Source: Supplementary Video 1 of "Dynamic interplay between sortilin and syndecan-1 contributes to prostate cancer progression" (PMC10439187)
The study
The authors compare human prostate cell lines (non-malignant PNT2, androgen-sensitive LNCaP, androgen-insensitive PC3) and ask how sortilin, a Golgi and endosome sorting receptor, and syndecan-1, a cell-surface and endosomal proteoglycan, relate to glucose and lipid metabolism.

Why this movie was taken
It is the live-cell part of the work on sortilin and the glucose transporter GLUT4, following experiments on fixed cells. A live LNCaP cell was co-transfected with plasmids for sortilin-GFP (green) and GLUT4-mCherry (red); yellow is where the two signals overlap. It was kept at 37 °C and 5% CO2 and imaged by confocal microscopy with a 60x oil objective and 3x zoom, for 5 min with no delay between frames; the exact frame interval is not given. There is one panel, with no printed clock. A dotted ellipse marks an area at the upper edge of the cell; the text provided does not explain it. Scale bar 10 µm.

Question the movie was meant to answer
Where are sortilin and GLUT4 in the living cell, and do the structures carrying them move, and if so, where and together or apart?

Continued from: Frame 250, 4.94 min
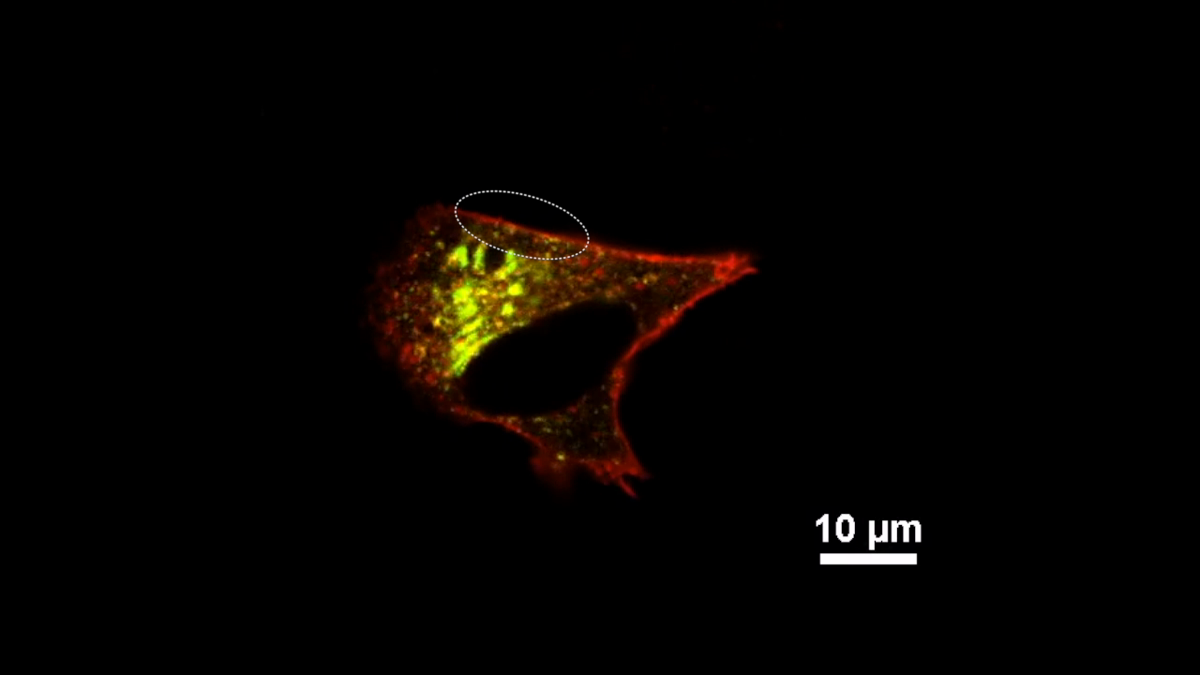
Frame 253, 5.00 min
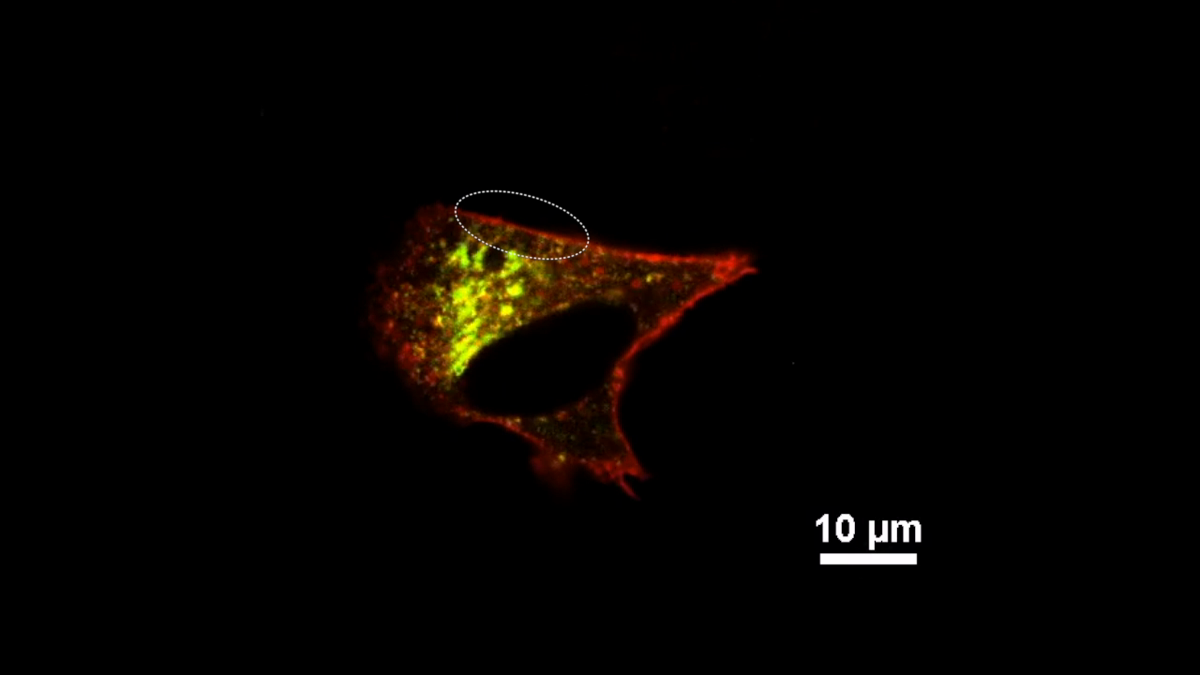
The cell ends the recording with its sorting machinery still running but its overall layout unchanged. In these last four seconds or so, fine puncta reshuffle through the cytoplasm and the ellipse. Larger compartments stay put: the perinuclear sortilin–GLUT4 clumps, three GLUT4-rich bodies just under 1 µm across between the ellipse and the arm, and a punctum carrying both proteins near the lower membrane. This fits small carriers exchanging among slower organelles, though individual paths cannot be followed. Two GLUT4-rich patches remain at the neck membrane with little sortilin, still discrete rather than spread, so delivery there stays unproven. Mixed pieces of the former arm ring also remain.

The strands near the ellipse now look shorter and more irregular, so their elongation in the last note was probably focus or brief reshaping. They still flank a round unlabelled gap about 2 µm wide, possibly a vacuole or lipid droplet; no marker identifies it.

GLUT4 still lines the surface without evident sortilin. In other work, live LNCaP cells internalise an antibody to sortilin's extracellular domain [PMC12652466], so some endogenous sortilin does reach the surface; a small or rapidly retrieved pool would fit both results. The movie cannot show that sortilin drives GLUT4 traffic.

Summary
This LNCaP cell keeps sortilin-GFP in internal sorting compartments, while GLUT4-mCherry occupies both those compartments and the plasma membrane. From 0.00 to 5.00 min, a perinuclear cluster, probably Golgi and neighbouring endosomes, holds its place and carries both proteins, with some strands mainly sortilin. Around it, small puncta reshuffle within seconds. Larger carriers appear as rings about 1 µm across with both proteins in the rim, probably endosomes. Two in the lower extension drew together from 2.00 to 2.44 min, stayed separate at 3.08 min, and were lost from view by 3.73 min. A shared ring in the arm appeared to run about 2 µm inward between 1.87 and 1.94 min. GLUT4-rich bodies with little sortilin also move; one reached about 0.4 µm/s and reversed between 1.33 and 1.79 min. Another shared ring in the arm, sharp at 4.19–4.29 min, beaded and opened by 4.78 min. A shared carrier sat against the neck membrane from 3.87 to 4.86 min, then gave way to GLUT4-rich patches there. No fusion was resolved. The lower corner retracted by about 3.5 µm between 1.2 and 4.3 min, and a new spike grew from 4.64 min. Slow focus drift probably explains some disappearances.

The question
The movie answers partly. Location is clear: sortilin is perinuclear and on puncta and rings, overlapping GLUT4 heavily but not completely, while only GLUT4 visibly lines the surface (all frames, including 0.00 and 5.00 min). Shared structures do move, best seen as the rings at 1.94, 2.44 and 3.08 min, and GLUT4 can move with little visible sortilin (1.33–1.79 min). Destination is unresolved. Puncta in the ellipse show no net outward direction, and a compact shared body beneath the membrane at 3.08–3.15 min vanished without adding GLUT4 to the surface. The best candidate for delivery is the neck carrier (4.72–5.00 min), but its GLUT4 patches do not visibly spread. Small puncta cannot be tracked, one optical section loses carriers, and both proteins are overexpressed, so the movie cannot show that sortilin drives GLUT4 traffic.

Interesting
The filled GLUT4-rich bodies may be multivesicular bodies or lysosomes, where acid would hide internalised sortilin-GFP, or a route without sortilin. In fibroblasts lacking sortilin, GLUT4 is rapidly degraded in lysosomes, and adding sortilin prolongs its life [PMC5824963], so these bodies could be GLUT4 that escaped retrieval. Confidence is moderate that they are distinct and low on identity. Swapping the tags, using acid-resistant fluorophores and adding a far-red LAMP1 or lysosome marker would separate these.

GLUT4 outlines a loop nearly 2 µm across in the right-hand point, with a lumen visible from about 0.6 min through 5.00 min and little sortilin. It could be a macropinosome, since LNCaP cells are macropinocytic [PMC7048872], but its long stay in the point fits a membrane fold at least as well. Confidence is low; far-red dextran uptake, z-stacks and a macropinocytosis inhibitor such as EIPA would test it.

A round unlabelled gap, about 2 µm wide, persists beside the sortilin-rich strands from 0.00 to 5.00 min. It could be a lipid droplet or vacuole excluding both proteins. Confidence is high that it persists and low on identity; a far-red neutral-lipid dye, with and without fatty-acid loading, would test it.

